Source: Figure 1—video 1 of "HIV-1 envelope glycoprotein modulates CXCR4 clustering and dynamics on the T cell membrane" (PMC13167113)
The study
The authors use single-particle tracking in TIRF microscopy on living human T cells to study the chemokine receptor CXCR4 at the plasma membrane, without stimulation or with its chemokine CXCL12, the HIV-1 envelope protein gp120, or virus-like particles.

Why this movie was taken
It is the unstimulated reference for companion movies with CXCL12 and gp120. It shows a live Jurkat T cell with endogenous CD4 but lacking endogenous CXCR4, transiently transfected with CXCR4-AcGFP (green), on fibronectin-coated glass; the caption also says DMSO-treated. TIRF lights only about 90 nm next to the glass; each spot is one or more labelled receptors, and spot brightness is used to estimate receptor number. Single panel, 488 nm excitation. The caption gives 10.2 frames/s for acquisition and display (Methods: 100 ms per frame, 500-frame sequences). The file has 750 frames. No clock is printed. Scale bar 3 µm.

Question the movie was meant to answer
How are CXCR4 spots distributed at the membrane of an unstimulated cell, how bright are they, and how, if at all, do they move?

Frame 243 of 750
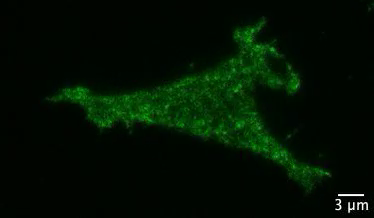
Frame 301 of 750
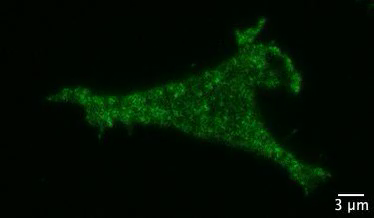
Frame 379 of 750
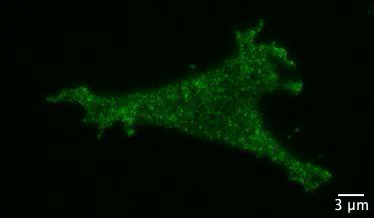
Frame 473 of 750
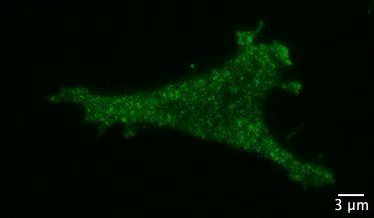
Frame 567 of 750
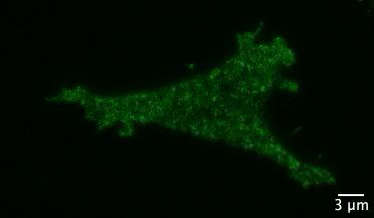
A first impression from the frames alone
Membrane repeatedly bridges to one fixed outlying contact, encloses a gap and fills it, while the two links to that contact swap. Seen: an outer strand and an inner band both reach the distal patch and enclose a dark gap (about 243-278). The outer strand is continuous while the inner band loses its reach (about 300-342). The outer link then parts as the gap fills into a lobe (about 364-407). Later the inner link returns and becomes a finger. Inference: the patch may be an adhesion that guides membrane back, and the two links may compete for tension or for membrane. Fast filling suggests a veil of existing membrane settling onto the glass. With only one exchange and one return, coincidence is possible.

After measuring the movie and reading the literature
T cell membrane appears to land beside outlying contact
In one resting T cell, a small outlying contact on the glass becomes joined to the cell body by two links, one of which brightens almost all at once as if a sheet of membrane were lowered from above, before the space between slowly fills.

Not tested here: height, adhesion and force. There is one cell, one patch and one exchange of links, with only the receptor labelled.

The event is real. A CXCR4-bright patch sits apart from the cell at frame 1. A strand from the upper arm reaches it by about 129-267, and an inner band at about 205-241, enclosing a dark gap. The outer strand parts at about 343-379, the gap fills, and the inner link ends as a finger. Drift and bleaching were corrected.

Three parts of the first reading change. The patch shifts about 0.75 µm out and most of the way back, and triples in area before shrinking, so it is persistent rather than fixed. The inner band thins at about 309 but stays above glare (0.53 against 0.20). The two links overlap for about 90 file frames; r is -0.45 with p 0.06, near -0.1 after detrending, and positive late. Competition for tension or membrane is not shown.

The settling veil is better supported, but for the inner band, not the gap. Between frames 205 and 211 a 1.7 µm zone brightens from 0.18 to 0.46 with its ends half a decoded frame apart, and a faint sheet spans most of the distance by 209-211. A later rise in the same zone does run from body to patch, so a front would have been visible and lateral advance probably follows. The evidence is limited: the event was selected for speed, synchrony was common among selected events, and membrane above the glass beforehand was barely above modelled glare. The gap fills over tens of frames, which ordinary spreading could explain.

Repeats are partial. In 2 of 5 opened movies a patch later joins the body or the gap beside it fills. The exchange of links repeats in 0 of 5, and the sheet landing in 0 of 5; one movie shows a detached patch appearing in place. Several automatic hits proved to be off-cell objects and were dropped.

The source figures and passages examined treat particles, or percentages of polarised and migrating cells, not edge behaviour. Vertical movement of T-cell protrusion tips in TIRF is published, as are advance onto a filopodial adhesion and gap bridging. What remains is one unusually broad landing-like event. Simultaneous TIRF and epifluorescence or interference reflection, with an adhesion marker, would decide it.

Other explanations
1) Lateral actin-driven advance. For the first arrival: against, synchronous rise; about 20%. For the later brightening and the slow gap fill: favoured by the body-to-patch second rise and the gradual gap front; about 55% for the gap.
2) Bleb-like pressure-driven sheet. For: sub-second. Against: sharp-edged sheet ending on the patch, no rounded expansion. About 10%.
3) The links compete for tension or membrane. For: inner is weakest (about 309) while outer is strong, and inner recovers as outer parts. Against: one exchange only, about 90 file frames of overlap, inner never breaks, p 0.06-0.19, detrended r about -0.1, r positive later. About 10%; not shown.
4) Patch is an adhesion that guides membrane back. For: both links end on it; in fig3-video2 a spot is likewise joined. Against: no adhesion marker, patch drifts and changes size, and it may simply be the lowest part of a sheet already there. About 35%, untested.
5) Drift, focus, bleaching, codec or glare. Local event, control flat, drift corrected; under 5%.
6) Patch is debris or another cell. It grows, joins and has similar speckle; under 5%. Off-cell objects do exist in fig1-video2.

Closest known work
PMC4361759 (opened, selected passages), nearest: TIRF of membrane-labelled primary T lymphocytes; protrusion tips seen as submicrometre spots with movements of seconds or less and under 100 nm normal to the glass. Same: T cell, brightness read as height, isolated contacts. Left as new: a micrometre-wide sheet arriving between body and an existing patch in a spread cell (one event).
PMC4167701 (opened, selected passages): in fibroblasts on fibronectin, a filopodial integrin adhesion forms ahead and the lamellipodium advances along the shaft to it over minutes. Same: outlying contact later reached. Differs: labelled adhesion, lateral advance, cell type.
PMC7511357 (opened, selected passages): HUVEC and fibroblasts bridge patterned adhesive gaps, opposed by membrane tension. Same: bridging to separate contact. Differs: cells, patterns, time scale.
PMC10036606, PMC8145674 (not opened, search text only): small T-cell contacts and close-contact stabilisation.

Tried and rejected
Link anticorrelation: not significant, vanishes on detrending. 'Inner link breaks': no, stays above glare. Veil over the gap: dark-pixel excess over modelled glare 0.03-0.06 at frames 25-191 and 343, 0.00-0.04 at 251-321, pixel residual SD about 0.03, so neither shown nor excluded. Detector hits as repeats: of 8 events over 50 px in all six movies, 7 have end lags under 0.75 frame, so synchrony is not special to this event. Inspection of six companion hits: fig1-video2 231 and 279 are transient or moving off-cell objects and were dropped (307, same site, dropped by inference); 451 is a slow ragged edge fill with rim spots; fig3-video2 87 is an edge ruffle, 659 a dim off-cell haze; only fig4-video1 345 is a clear in-place appearance.

